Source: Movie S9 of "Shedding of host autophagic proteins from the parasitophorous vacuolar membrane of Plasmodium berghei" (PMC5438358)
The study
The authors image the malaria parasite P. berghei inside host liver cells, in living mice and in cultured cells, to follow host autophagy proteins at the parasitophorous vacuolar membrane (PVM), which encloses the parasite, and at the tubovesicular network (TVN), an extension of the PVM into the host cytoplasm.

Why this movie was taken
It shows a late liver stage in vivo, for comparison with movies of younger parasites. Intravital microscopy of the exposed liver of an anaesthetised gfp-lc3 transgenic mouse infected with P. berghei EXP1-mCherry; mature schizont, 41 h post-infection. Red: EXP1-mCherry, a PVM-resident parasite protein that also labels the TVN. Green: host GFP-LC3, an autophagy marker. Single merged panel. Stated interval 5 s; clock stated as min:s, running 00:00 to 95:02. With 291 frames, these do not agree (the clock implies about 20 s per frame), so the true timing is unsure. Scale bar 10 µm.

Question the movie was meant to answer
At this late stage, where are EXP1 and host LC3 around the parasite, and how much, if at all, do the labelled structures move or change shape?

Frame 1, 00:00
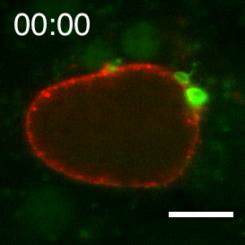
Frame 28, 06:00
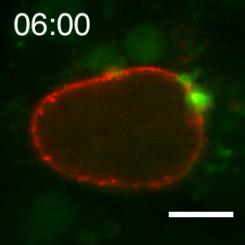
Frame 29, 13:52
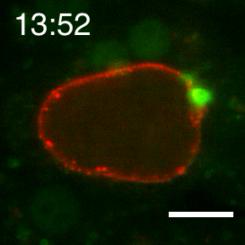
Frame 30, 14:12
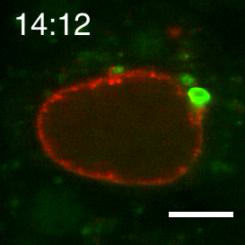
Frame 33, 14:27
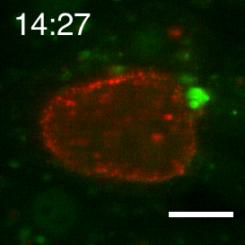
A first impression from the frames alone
A late schizont's vacuole profile shrinks when growth would be expected. Seen: the deep outline goes from about 26 x 18.5 µm (early) to 25 x 18 (to 26:17), 22 x 15.5 (after 80 min) and 20.5 x 15 (95:02). Patch-to-body spacing falls in similar proportion to vacuole length, while the internuclear distance and the external-spot-to-body distance barely change, so a change of image scale is unlikely. Established: liver schizonts normally enlarge at this age. Inference: volume loss or osmotic contraction under imaging or surgical stress, early parasite failure, or rounding up in depth without volume loss. The largest steps fall in unrecorded gaps, so no rate can be given.

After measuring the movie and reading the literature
A malaria liver parasite's vacuole shrinks during imaging
In the single parasite filmed, the compartment holding a late-stage malaria parasite in a living mouse lost over a third of its cross-section in 95 minutes while its membrane outline stayed continuous and two nearby host nuclei kept their spacing; the cause was not tested, but stress or early failure is more likely than normal development.

What is missing comes first: no z-stack, viability marker, light-dose control or unimaged control exists, so volume and cause are untested. What follows concerns one parasite in one movie.

The claim is that a late P. berghei liver schizont gets smaller when growth is expected. The smaller profile is in the pixels. Tracing the EXP1-mCherry ring in 291 of 291 frames gives a median outline of 26.7 x 18.1 µm in the first block, 25.0 x 17.4 in the second, 21.8 x 14.9 after the long gap and 21.0 x 14.4 at the end, a 37% loss of section area; crest-to-crest reading agrees.

The main danger is focus, since breathing moves the liver and shallow planes look smaller. Early and late area ranges do not overlap, and in 6 of 6 best background-matched pairs late area is 0.72-0.77 of early. Those pairs share one late frame and match only moderately (cc 0.72-0.73). Two host nuclei stay 192-196 px apart early and 189-192 late, so scale and tissue barely changed.

The largest step sits at a splice: frames 121-122 have early stamps but the late background and dim rim. It has no known rate. Slopes are negative in 4 of 4 blocks, but depth drift could contribute and the first block looks flat.

Volume loss is inferred. Length and width fall together and shallow sections are smaller too, though weakly matched. Isotropic shrinkage would halve the volume.

It does not clearly repeat: 0 of 5 other movies. S1 and S2 in vivo rise 4-5%, S4 and S5 grow strongly in vitro, and S3, the only other late in vivo movie, lasts 6.6 min and follows edge blur. S2 keeps its area while its red signal more than halves, which speaks against imaging always causing shrinkage.

The likeliest cause is stress or early failure in an exposed, anaesthetised, laser-scanned liver. Against a lytic death, the outline remains continuous, unlike the rupture and EXP1 loss described at egress. The LC3 bodies persist, with no reliable detachment.

The source prints the smaller profile in Fig. 2d, but neither its legend, the S9 caption nor the passages I read mention it. What remains new is modest: a measured contraction, and a caution that the 'stationary and stunted' TVN was filmed on a vacuole that was itself contracting and may have been unwell.

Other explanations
1. Focus change or tilt, about 6%. For: breathing shifts focus, shallow planes look smaller, and the largest step coincides with a splice, a dimmer rim and a poorer background match. Against: epoch ranges do not overlap over many focal levels; matched pairs are smaller. 2. Rescaling or tissue shrinkage, about 2%. Against: nuclear spacing changes 2%, vacuole length 21%. 3. Rounding up in depth at constant volume, about 20%. Against: shallow sections also smaller, aspect ratio constant; for: vertical extent never recorded. 4. Programmed contraction as replication ends or before egress, about 12%. For: caption says the TVN is stunted when replication ends. Against: S4 is still expanding at 42:00 in vitro; passages on egress describe PVM rupture with loss of clear EXP1 staining, not seen here. 5. Host-driven osmotic water loss, about 10%: AQP3 reaches this membrane; untested here. Causes 4 and 5 can overlap with stress, so figures do not sum to one.

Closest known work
Nearest opened: PMC5438358 (source; passages and Figs 1, 2): same parasite, smaller profile printed but unremarked. Left as new: the measured contraction of that one vacuole and the caution it puts on the 'stunted' TVN reading. PMC3164640 (opened, passages): live EXP1-mCherry PVM in late P. berghei in vitro; same marker, but rupture and EXP1 loss; no contraction in the passages returned. PMC5979039 (opened, passages): AQP3-mutant host cells hold EEFs about 65% smaller at 36-48 h; arrested growth across a population, not one vacuole losing size. PMC4364735 and PMC5995216 (opened only by term search, no match for shrinkage words). PMC2775639 and PMC12738901 (not opened, abstracts only): real-time liver-stage imaging; cell-size change as phototoxicity readout in mammalian cells. No tracked in vivo contraction was found, within a limited search of open papers.

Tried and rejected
First nuclear tracker hit its search-box edge; its 'NN' values in a check (196.5 to 184.8 to 191.2 px) were discarded and redone. LC3 patch left outside the retreating PVM: offset 5.3 px early, 7.1 late, early frames 3.0-8.4, so no firm detachment. S3 shrinkage: unproven, focus and saturation. Sudden collapse at 26:17-26:22: rejected as a misplaced join.

